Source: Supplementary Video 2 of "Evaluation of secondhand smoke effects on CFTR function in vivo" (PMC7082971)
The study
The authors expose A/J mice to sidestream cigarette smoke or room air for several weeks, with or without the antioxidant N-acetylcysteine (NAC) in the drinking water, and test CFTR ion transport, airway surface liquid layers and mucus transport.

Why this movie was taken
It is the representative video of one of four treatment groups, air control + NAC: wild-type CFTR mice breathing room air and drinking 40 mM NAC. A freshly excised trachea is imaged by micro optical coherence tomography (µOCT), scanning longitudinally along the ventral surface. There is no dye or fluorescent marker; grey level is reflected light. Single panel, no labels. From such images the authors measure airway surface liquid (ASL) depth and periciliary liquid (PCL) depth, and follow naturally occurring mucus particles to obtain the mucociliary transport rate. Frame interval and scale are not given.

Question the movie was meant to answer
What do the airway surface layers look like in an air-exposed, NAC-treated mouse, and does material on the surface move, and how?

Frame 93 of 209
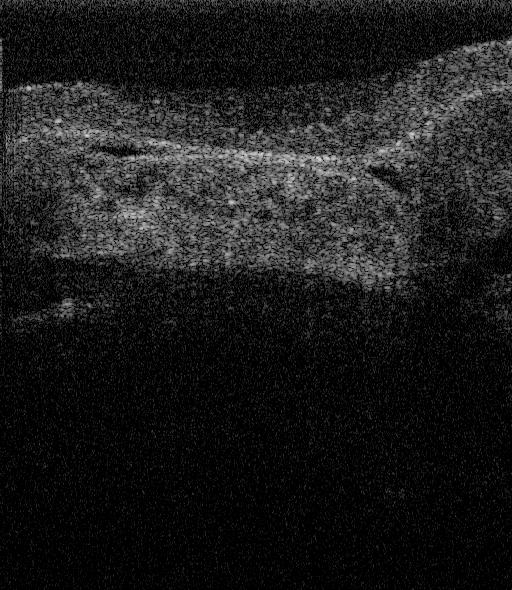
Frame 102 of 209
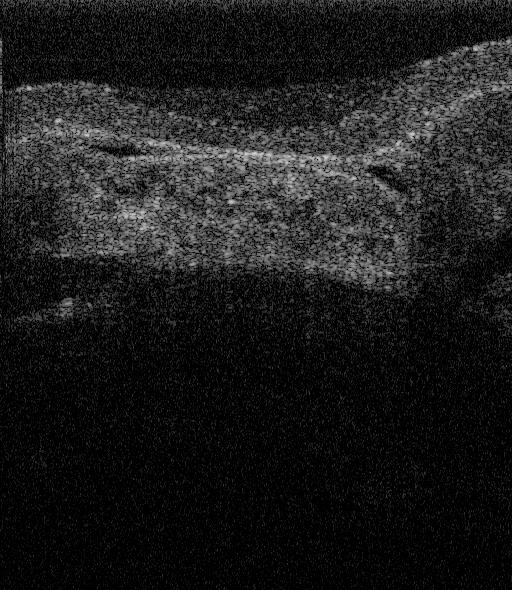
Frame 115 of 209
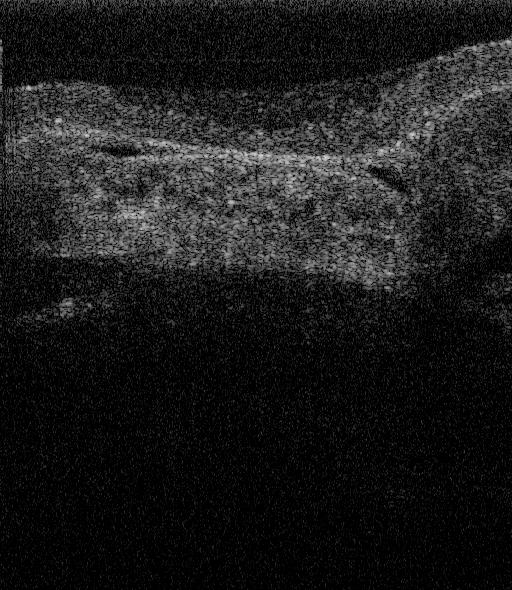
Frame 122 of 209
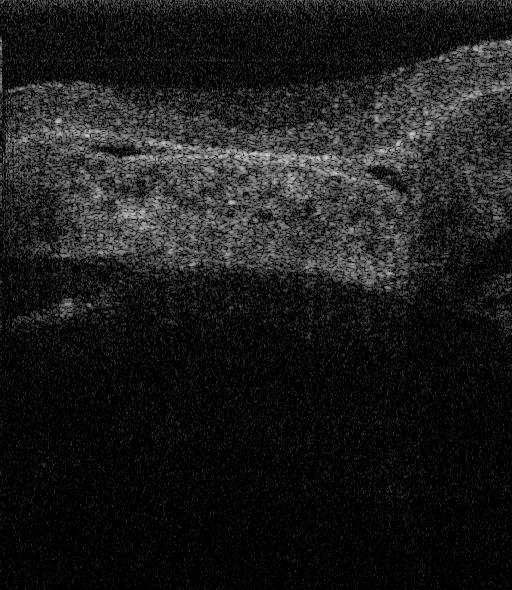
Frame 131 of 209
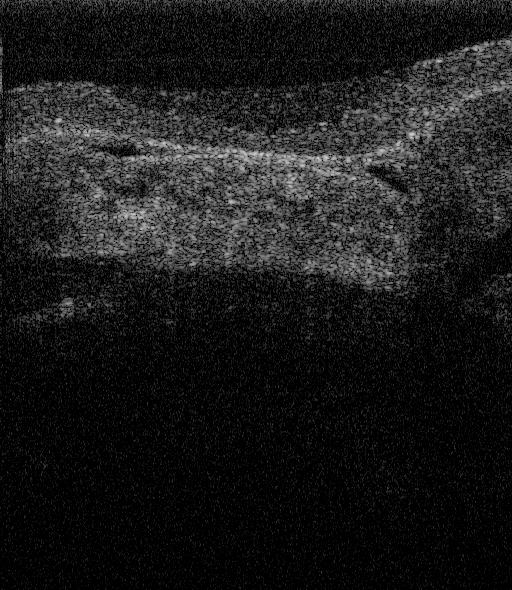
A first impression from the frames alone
The visible forward and backward flows do not seem to balance within the scan plane. Seen (tracking notes): the mid-depth stream toward the steeper slope is both thicker and about twice as fast as the thin layer moving back along the cells, yet the pool's depth and top stay constant. Established: in a closed two-dimensional loop, volume carried forward must equal volume carried back, so a thin driving layer should move faster than its thick return flow. The reverse is seen. Inference: either a very thin, fast layer among the cilia is unresolved, or liquid enters and leaves sideways, or the mid-depth stream is driven by something other than cilia, such as thermal or surface-tension convection. This weakens the simple reading of a cilia-driven layer with a passive return above it.

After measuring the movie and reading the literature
Windpipe pool flows do not balance locally
In a small liquid pool on a mouse windpipe, the visible forward stream outweighs the visible backward stream; the backflow tends to be faster nearer the cells, where tracking fails, but assuming that it speeds up further balances only 2 of 7 positions, so hidden flow beside the cells, sideways flow and measurement error all remain open.

The limits come first. If liquid only circulates within the scan plane, forward and backward flux must cancel at every position. Extending the measured profile to the cells achieves this in 2 of 7 segments, or 3 of 7 in frames 85-190. The layer that might carry the rest was not seen, and a faint artificial flow showed that this method would miss it. Parallel planes, tracers among the cilia and a stopped-cilia control do not exist.

The two streams are real. Correlation over all frames, with a shuffled control, gives rightward mid-depth flow of 0.5-1.0 px/frame in 7 of 7 segments and clear leftward flow nearer the cells in 4 of 7. Tissue and surface are steady. Resolved forward flux is 2.9 times backward flux in sum, and larger in 5 of 7 segments.

The speed claim is only partly right. At x280-320 the backward flow is -0.41, -0.98 and -1.32 px/frame at 14, 10 and 8 px above the cells, exceeding the forward stream there. Flecks sampled higher therefore understate it. This favours driving from the cell side, with part of the backward flux hidden in the lowest 5-7 px, as one of the first reader's own alternatives proposed. Hence the imbalance alone does not count against cilia; nor does anything here prove cilia.

The average over segments is compatible with zero, but this is weak support: it is also compatible without any extrapolation (+4.8±4.0) and the scatter is large. The local misfit is firmer. x210-285 stays positive and x170-210 negative in 7 of 7 profile models. Sideways flow near the cells, a misjudged wall or an unresolved fast layer could each cause it. Mid-stream scatterers stay correlated for about a dozen frames at x245-285, suggesting mainly in-plane motion at that depth only.

Opposed streams recur in 2 of 3 other movies. In air control, leftward flow near the cells is faster than the rightward flow above in 5 of 5 positions, as a driving layer should be, yet resolved forward flux is again the larger in 5 of 5. In smoke the near-cell layer is also faster at x335-410; in smoke+NAC all resolved flow is one way and fastest at the air surface.

The paper reports layer depths and one transport rate, with no velocity profile. Zero-net-flux ciliary flow with backflow is known in theory (PMC13229090) and in closed nodal-cavity models (PMC6124027). What remains is a caution: particle speed in one plane of a standing pool need not measure clearance.

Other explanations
1) Sideways exchange out of the plane: 30% as main cause of the local misfit. For: flux apparently changes by ~35 px2/frame between x170-210 and x210-250, under every profile model tried. Against: mid-stream scatterers stay correlated for about 12 frames at x245-285 (0.178 to 0.088), which with a ~2 µm slice (PMC3553101; scale here assumed) suggests mainly in-plane motion at mid-depth. Near-cell layer untested. No parallel plane exists.
2) Measurement bias: 15%. Hand-drawn wall, static bright cell tips at h 0-5, few faint near-wall flecks. The bright control shows no general bias; the faint control fails. Varying the wall by ±2 px does not close 5 of 7 segments.
3) Thermal or surface-tension convection: 5% here. Against: flow slows toward the air surface in 3 of 7 segments and bright objects at the surface near x185 and x290 hardly move; the other 4 segments do not settle it. It remains open for smoke+NAC, where flow is fastest at the surface.
4) Flecks retarded by cilia: not testable below h=5.

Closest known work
Nearest: PMC13229090 (opened), theory of ciliated ducts: at stall net flux is zero and, under adverse pressure, flow in the ciliary layer persists while the core flows back. Same principle; differs as a duct model without an air surface.
PMC6124027 (opened): nodal flow in a sealed cavity has leftward flow near cilia and counter-rightward flow away from them; same closed-loop principle, different organ, simulation.
PMC5510810 (opened): airway-cilia model with parabolic mean profile; no return flow in passages read.
PMC3553101 (opened): the µOCT method, one MCT velocity, 2 µm slice.
PMC12779159 (opened): simulated swirls, mainly in the surface plane. PMC11444503 (opened): µOCT of ferret and human airways; no recirculation in passages found.
Search only, not opened: PMC2654158, PMC9529266, PMC5678121.
Left as new: depth-resolved opposed flow over excised mouse trachea in this data set and its local flux misfit, whose cause is unresolved.

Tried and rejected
Kymograph along the wall: too noisy. Five-frame particle matched filter: agrees in the bulk, near-wall peaks spread, medians quantised. Short-lag search to ±14 px/frame: no clean fast peak; at x280-320 h0-3 the top peak was rightward +7 and did not beat the null. Peaks near ±15 px at h=4 may be flicker of evenly spaced cell tips, not flow. 2D vector maps: opposed streams visible but sparse near cells. Faint injected control: failed. Seven profile models: none closes all segments. Rejected from my first report: 65% for the hidden-layer account, average balance as its main support, and air control as untestable.

